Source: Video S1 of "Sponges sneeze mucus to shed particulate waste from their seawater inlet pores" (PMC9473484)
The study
Sponges draw seawater in through small surface pores (ostia), filter it inside, and send it out through larger openings (oscula). The authors ask how sponges deal with solid waste, using time-lapse filming and measurements of collected particulate material.

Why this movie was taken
It is the main close-up record of the living sponge's outer surface. It combines time lapses of sponges in aquaria (LED lamps, inflowing seawater filtered at 10 µm) and of one undisturbed sponge on a Curaçao reef at 5 m depth (halogen lamp); which shots are which is not certain from the two frames seen. Olympus Tough TG-5 in microscopy mode, 7x, 1 image per min; playback speed varies (6 fps is printed on one shot). Aquarium filming lasted 24 h, reef filming 1 h 40 min, but no clock is visible in the frames seen. No genetic or fluorescent marker; contrast was enhanced, so colours are not a readout. Dark openings are ostia, separated by a paler web-like surface. A scale label (mm; 0.39 mm in the last frame) and authors' text and outlines are overlaid.

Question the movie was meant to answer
What happens over time at the sponge's outer surface, to its ostia, its tissue and any particles there?

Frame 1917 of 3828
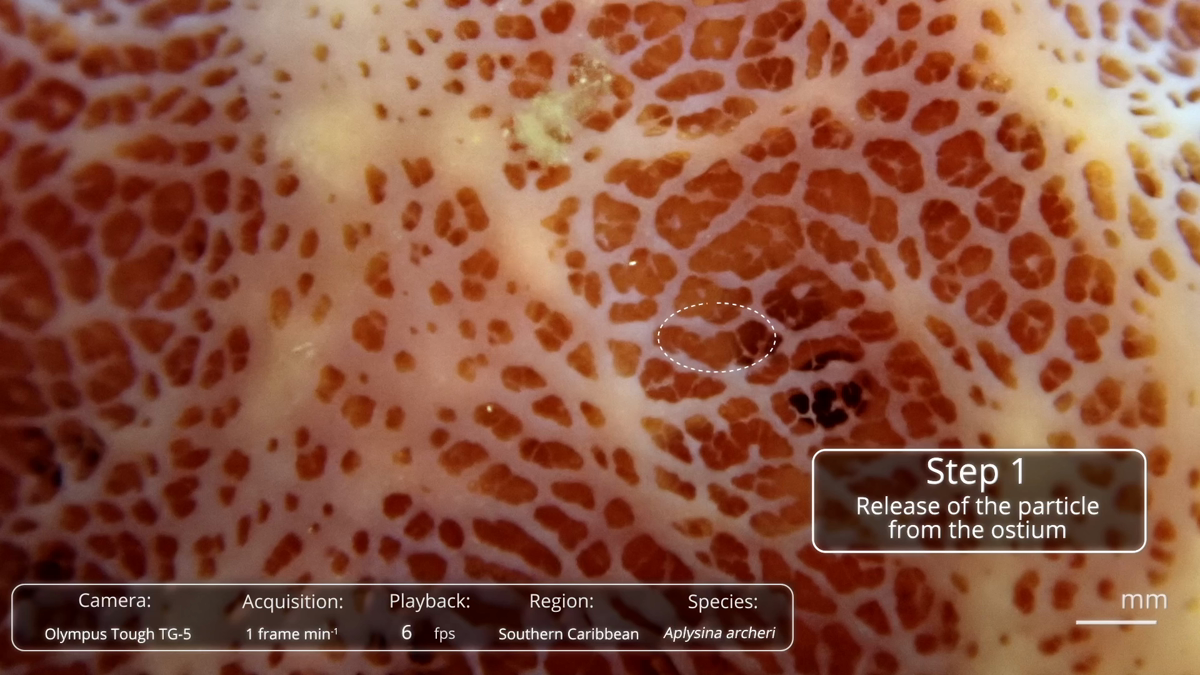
The outer skin of *Aplysina archeri* is a living sieve. Flattened pinacocytes cover its pale meshwork, and the gaps are the ostia, through which seawater enters. In sponges generally, flagellated choanocytes in internal chambers drive this flow, capture food-sized particles and send the filtered water out through the oscula. Oversized or inedible grains can lodge at the ostia or in the inhalant canals, and a sponge has no gut, nerves or muscle to remove them. The movie asks whether the intake surface can clear itself, and how.

Here the sponge appears to be in an intake-ready state: most ostia are open, many subdivided by fine tissue strands that probably screen coarse particles. Ostia are small and sparse over the thick pale ridges but wide and crowded between them, where a few very dark ones probably look straight down into canals. Open pores fit active pumping, though one still cannot show flow.

Solid material is already present. Bright specks sit in or over several ostia, and a pale, fluffy clump with embedded grains lies across the mesh, probably particles bound in mucus. The authors outline one group of ostia as the site of particle release, but this single frame shows no outward movement, so whether the clump came from inside or settled from the water remains open.

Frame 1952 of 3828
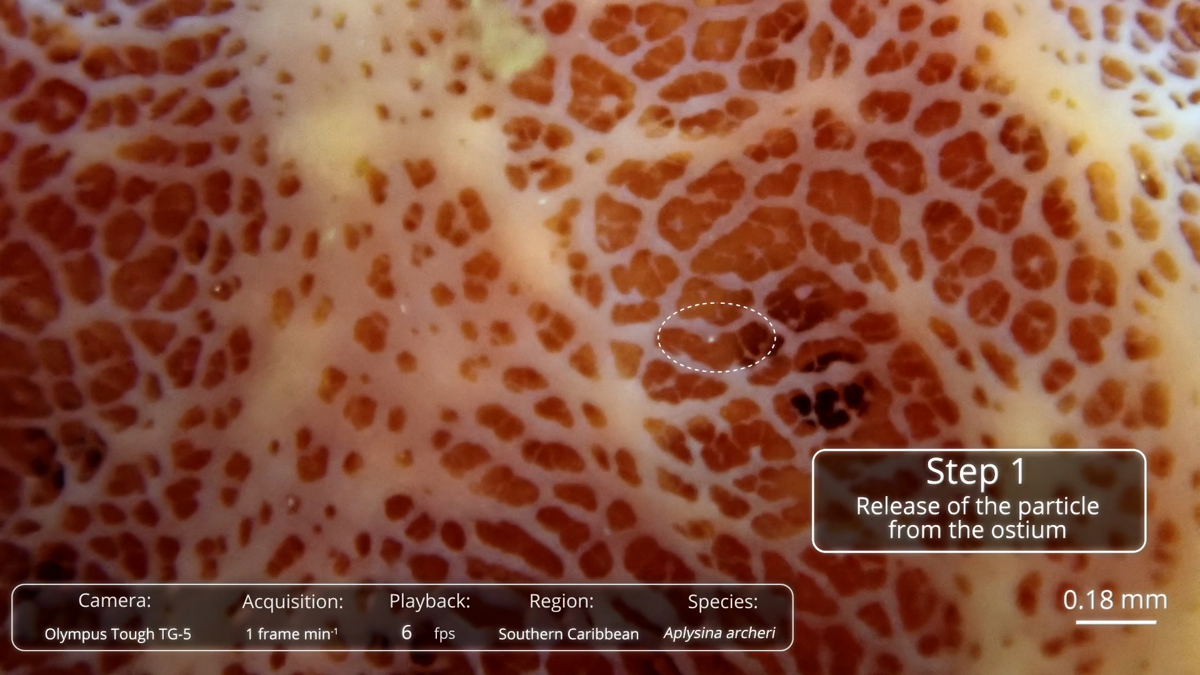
The sponge's surface is carrying solid material while the intake sieve itself stays still. Separate specks and a fibrous fragment creep steadily across ridges and open ostia, one speck covering roughly a quarter of a millimetre by the scale bar, yet the mesh keeps its shape. They were therefore not lodged, as the first note allowed. Their paths converge toward the thick pale tissue with few pores, and the fluffy clump also shifts before a similar clump appears nearby, perhaps the same one.

Slow, orderly travel past the ostia suggests that a cohesive mucus layer holds the particles against being sucked in and carries them along. Passive drift in ambient water would probably be faster and less consistent. What drives the layer is unseen; no pore or ridge visibly contracts here.

Late in the interval, a small pale speck appears in the outlined ostium. This fits particle release against the inflow, but a grain landing from outside could look the same until its onward path is seen.

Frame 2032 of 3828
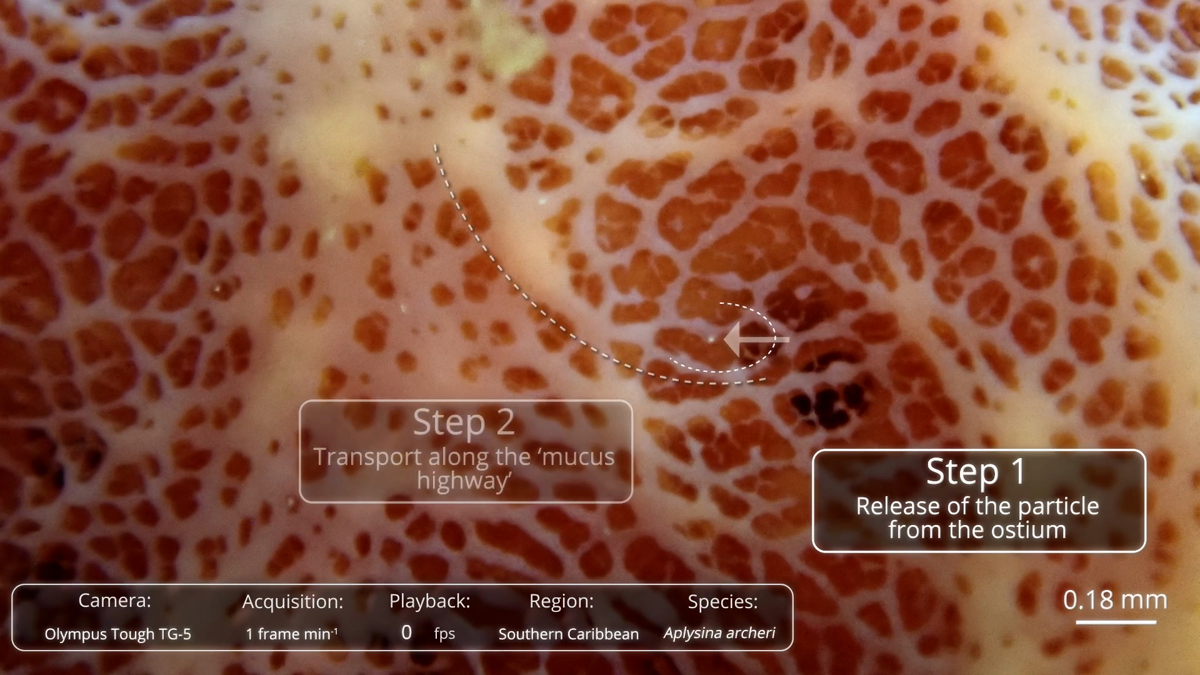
The sponge shows no new behaviour here because playback is paused (the shot now reads 0 fps). The stillness of its ostia, mesh and particles therefore says nothing about whether pumping or mucus transport has stopped. The pale speck still sits in the outlined ostium, so its release remains the authors' reading and its onward path is not yet shown.

The authors' drawn route, labelled a "mucus highway", gives that reading a testable form. It leaves the ostium, passes over neighbouring pores and follows the edge of the thick, pore-poor ridge toward the tissue where the fluffy clumps lie. This agrees with the convergence seen earlier. Such a ridge would make a sensible collecting lane, since fewer ostia probably means less local suction pulling mucus-bound grains back in. The mucus itself is not visible. If the idea is right, the speck should creep along this line, against or across the inflow, once time resumes.

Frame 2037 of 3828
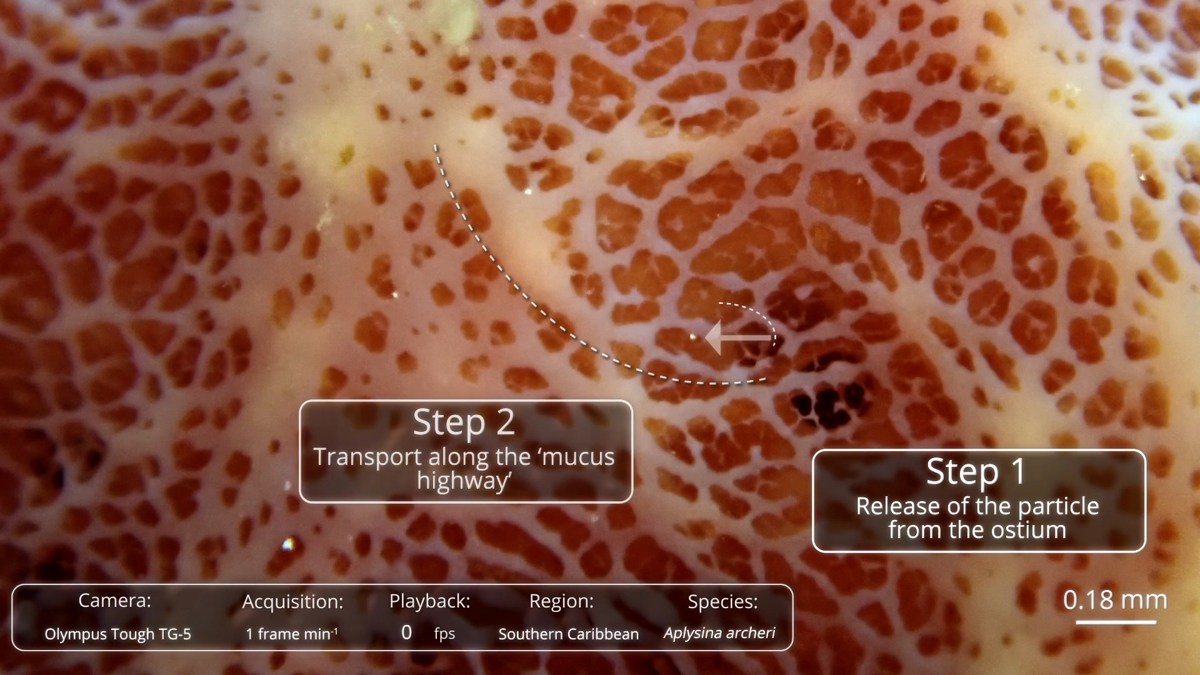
The sponge's surface transport is running again, although the playback label still reads 0 fps. The outlined speck has moved about 0.04 mm away from its dark ostium and is still on the surface over neighbouring mesh, not drawn back in. That gives the release reading its first onward step, but does not prove the grain came from inside. It has not yet joined the drawn route.

Several other specks and the fibrous fragment shift by similar small amounts, broadly toward the thick, pore-poor tissue. Grains of different size and position moving together fit one cohesive layer, presumably mucus, better than each being pushed separately. The upper fluffy clump appears displaced farther, though it could be a different clump.

The ostia and mesh keep their shape, so neither pore closure nor visible contraction accounts for this step. The motor remains unseen, perhaps mucus secretion or fine activity of surface cells. If this is one acquired image, the pace is tens of micrometres per minute.

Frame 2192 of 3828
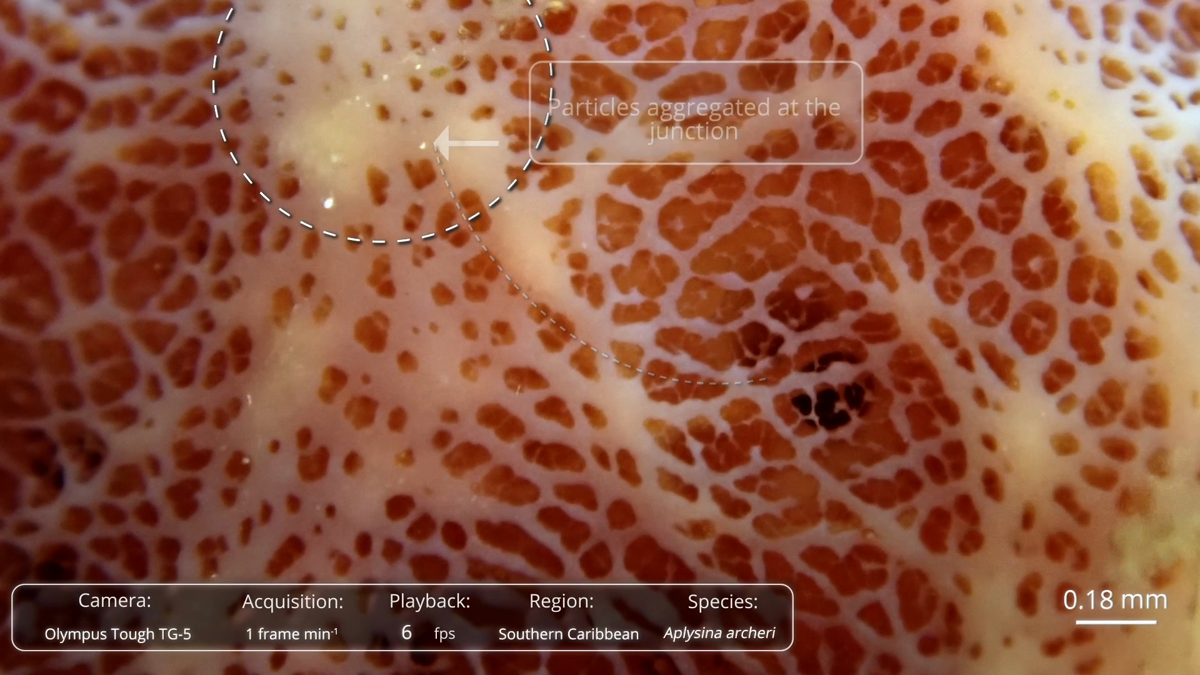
The sponge carries the released speck off its intake pores and onto the junction of thick, pore-poor tissue, about 0.75 mm farther on. The speck crosses neighbouring ostia, climbs onto the pale ridge and follows it. It stays to one side of the authors' drawn route, so that line is approximate, and meets its far end. It pauses only when playback stops, and no ostium draws it back.

The best evidence for a shared carrier is a larger, brighter grain coming from another part of the mesh. It covers nearly the same distance, step for step, and arrives at the same junction, where several specks now cluster. Matching speeds on converging paths suggest that a mucus sheet, itself unseen, flows in from several sides and gathers there, probably concentrating waste into clumps. Ambient current would more likely push everything one way.

Ostia and mesh keep their shape throughout, so visible tissue contraction is not the motor. Whether the junction sheds this material is not yet shown.

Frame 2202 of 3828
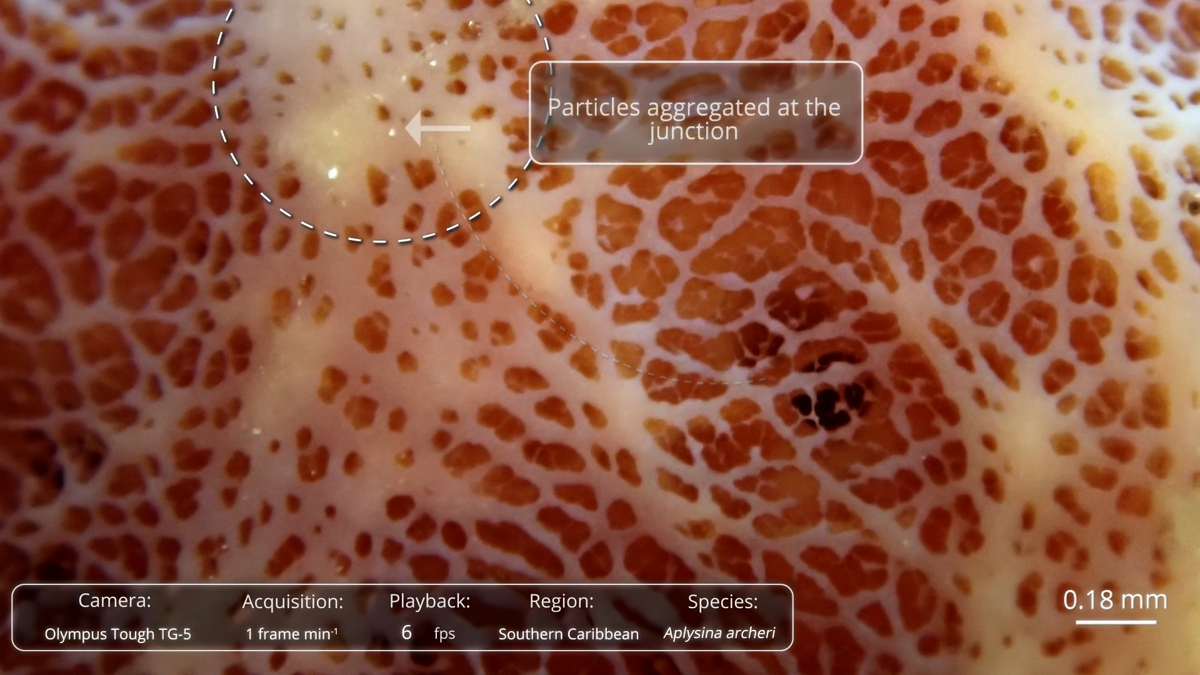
The sponge is drawing its surface waste together on the thick, pore-poor junction. The tracked speck moves about 0.07 mm farther in, and the larger bright grain moves nearly as far from a different direction, so the gap between them shrinks from about 0.25 to 0.16 mm. They have not yet joined. A fainter speck on the pale tissue below also seems to advance toward the junction by a similar step.

Similar steps in different directions, closing on one place, are hard to explain by a uniform current. They fit a mucus sheet, still unseen, flowing inward and probably compacting as it meets itself, which would bind scattered grains into a clump. The authors' label says the particles are aggregated, but the movie here shows aggregation still under way.

The ostia and mesh keep their shape, so tissue contraction is not visibly bringing the grains together. Nothing has yet been shed.

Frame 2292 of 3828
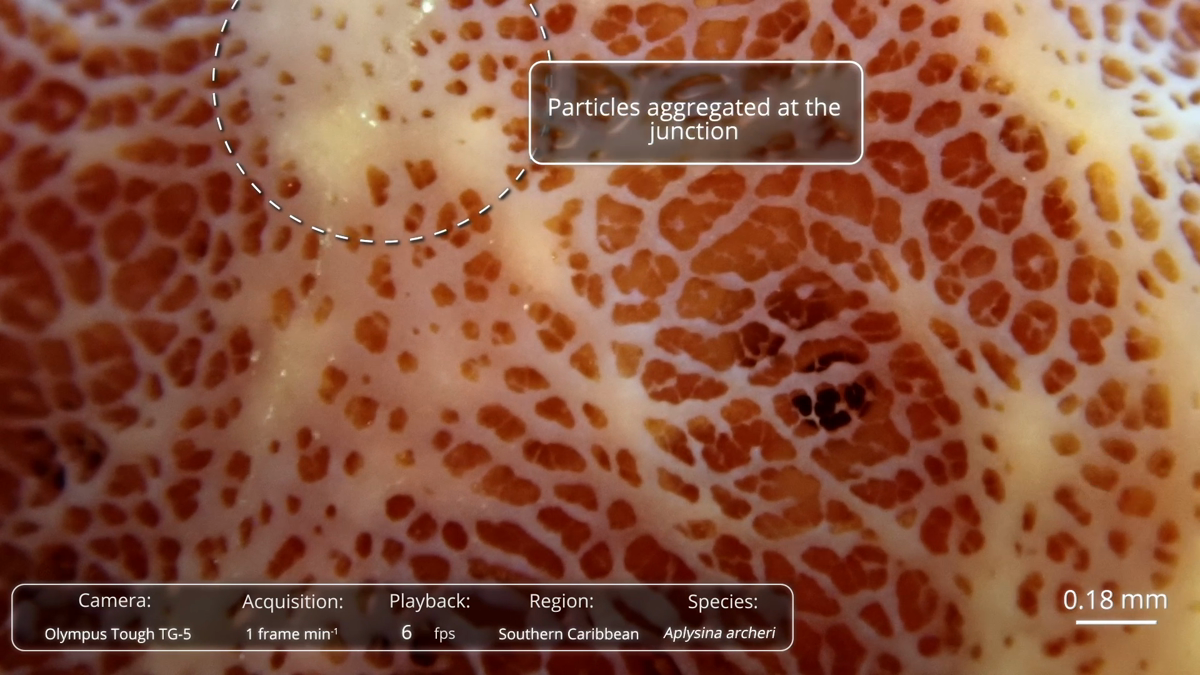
The sponge has joined the two grains at the junction, and they now travel as one load. The tracked speck and the larger bright grain meet early in the interval. The pair then moves about 0.3 mm along the thick, pore-poor tissue and reaches the edge of view. The junction therefore looks more like a confluence where loads merge before moving on than the final collecting point I suggested earlier.

New material keeps arriving. Small specks climb the pale ridge below and take the pair's former place, while another bright grain follows the ridge beside the drawn route, past open ostia. Reuse of that path supports a standing lane of flowing mucus. The lone grain covers a similar distance in less than half the time, so probably the mucus slows and thickens where streams converge.

Ostia and mesh hold their shape, so intake surface and cleaning appear to coexist. Actual shedding is still unseen, since the pair leaves the field still on the surface.

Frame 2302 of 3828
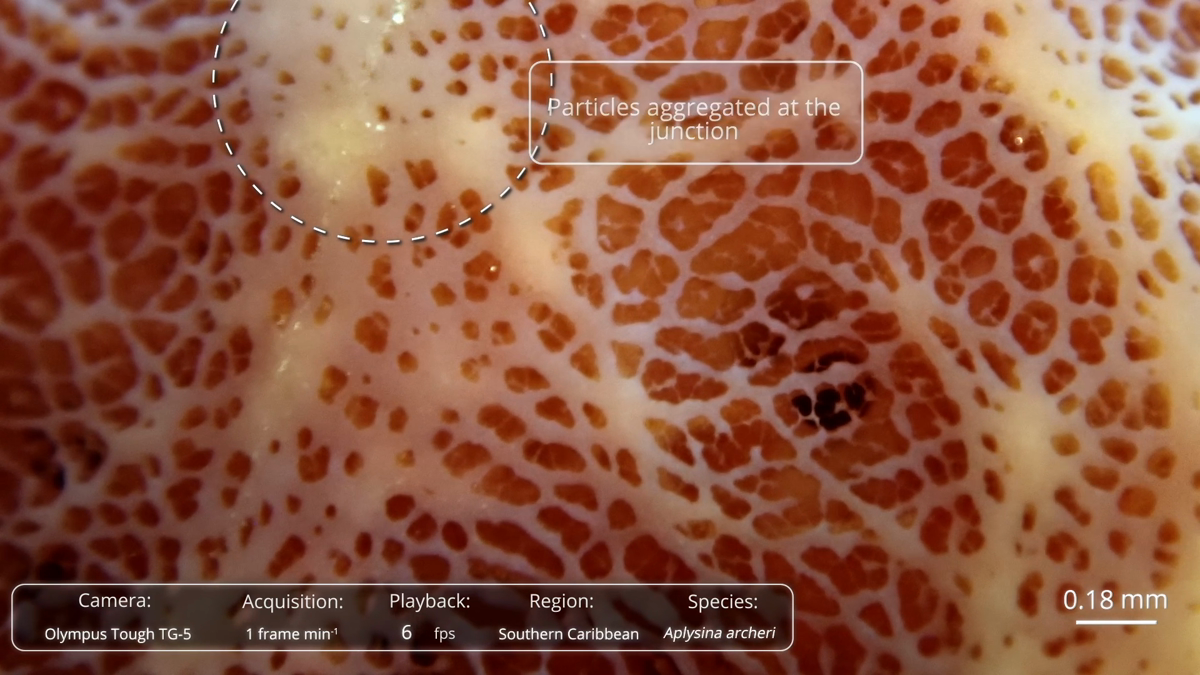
The sponge keeps feeding its collecting lanes after the merged pair has gone, so clearance looks like a continuing stream. The lone bright grain advances about 0.11 mm along the ridge toward the junction, passing beside open ostia without being drawn in. Small specks in the pale streak below the junction also shift toward it, and fresh specks occupy the upper junction as the previous load passes out of view.

On the far side of the pore field, another grain travels roughly 0.09 mm over the mesh to the edge of a different thick ridge. That suggests several lanes drain this surface. The grains share an overall direction, so a weak external current could contribute, but their sideways paths differ and mostly track the ridges, which still favours a guided mucus sheet.

Speed stays at tens of micrometres per minute if each jump is one image. Ostia and mesh hold their shape, so the driver, perhaps secretion or surface-cell activity, remains hidden.

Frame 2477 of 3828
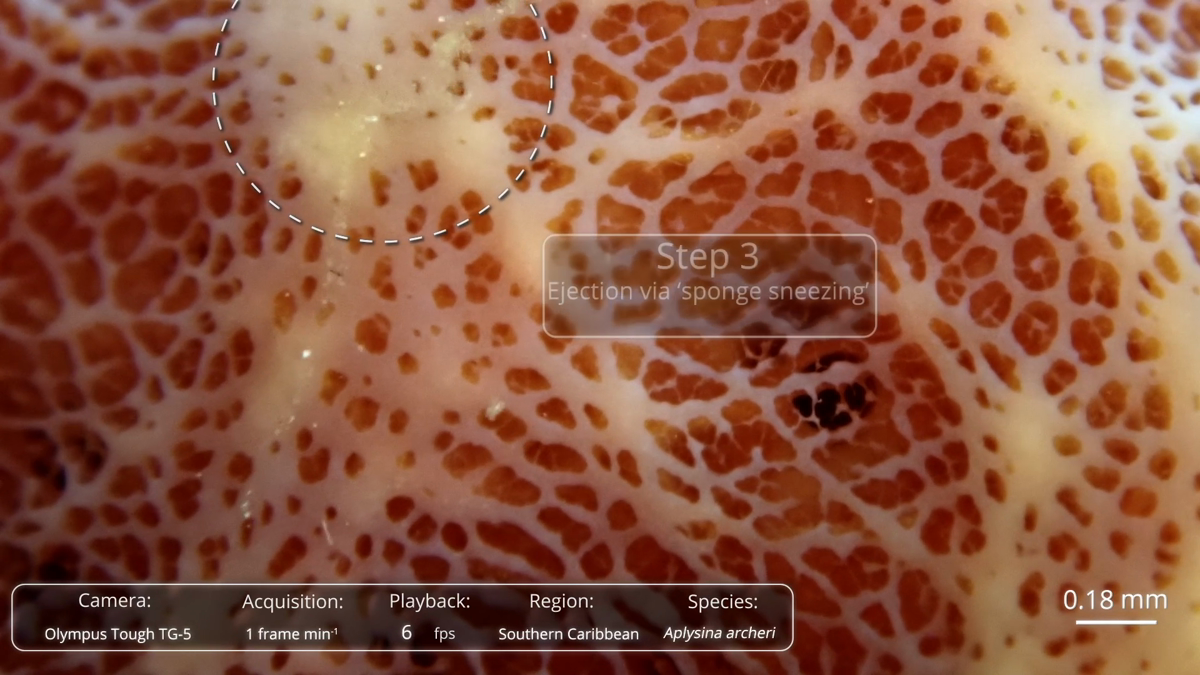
The sponge packs its waste into cohesive, stringy clumps and clears the junction, then starts loading it again. Early on, scattered grains thicken into fluffy material, and strands link the junction to a larger clump over neighbouring ostia. This clump draws up to the junction's edge, then shifts back out of view, and soon little remains before new specks climb the lower ridge. These strands are the most direct sign yet of the binding mucus earlier notes called unseen.

A small cluster also crosses the open pore field to the far ridge, away from the junction. It covers about 0.8 mm in some seventeen images, roughly 45 µm per minute. As it sets out, the larger clump is moving the opposite way, toward the junction. Opposite drifts on one surface are hard for any single current to produce, so several separate lanes probably drain this skin.

The new label names "sponge sneezing" as the ejection step. In other sponges this is a slow contraction, often lasting tens of minutes, but here ostia and mesh show no clear contraction. Clumps leave the view without visibly lifting off, so transport alone could explain the clearing, and ejection remains unshown.

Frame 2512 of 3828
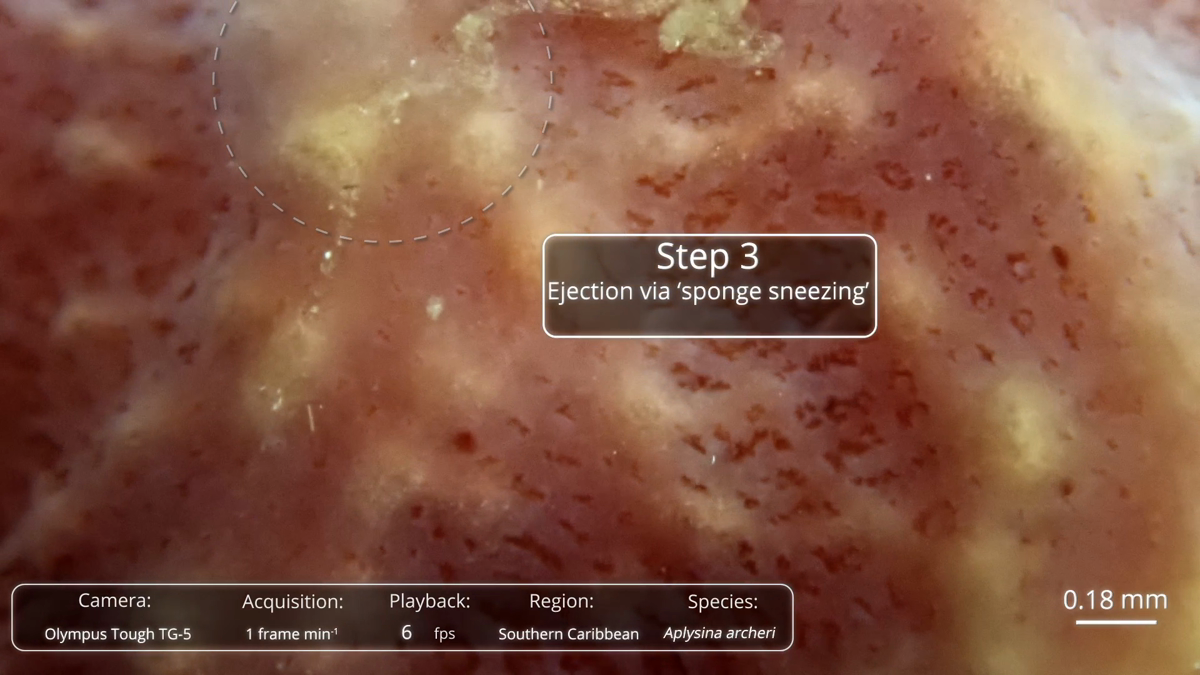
The sponge is now contracting its outer skin and closing its intake sieve, the first clear contraction in these notes. The ostia stay wide through the first half, then narrow across the whole field to slits or points, and even the very dark openings vanish. Grains on the surface remain fairly sharp, so lost focus alone cannot explain this. The meshwork broadens into a nearly continuous sheet with raised pale mounds, probably tissue drawn over spongin fibres. In other sponges, pinacocytes shorten through actomyosin and signal without nerves; a similar wave is likely here.

The specks and fibrous fragment advance until closure begins, then almost stall. A steady external current should have kept moving them, so transport probably depends on the sponge's own activity.

A large stringy clump appears above, linked toward the junction by a strand, but stays at the surface. Closure would limit re-entry and may loosen mucus, though ejection is not yet shown.

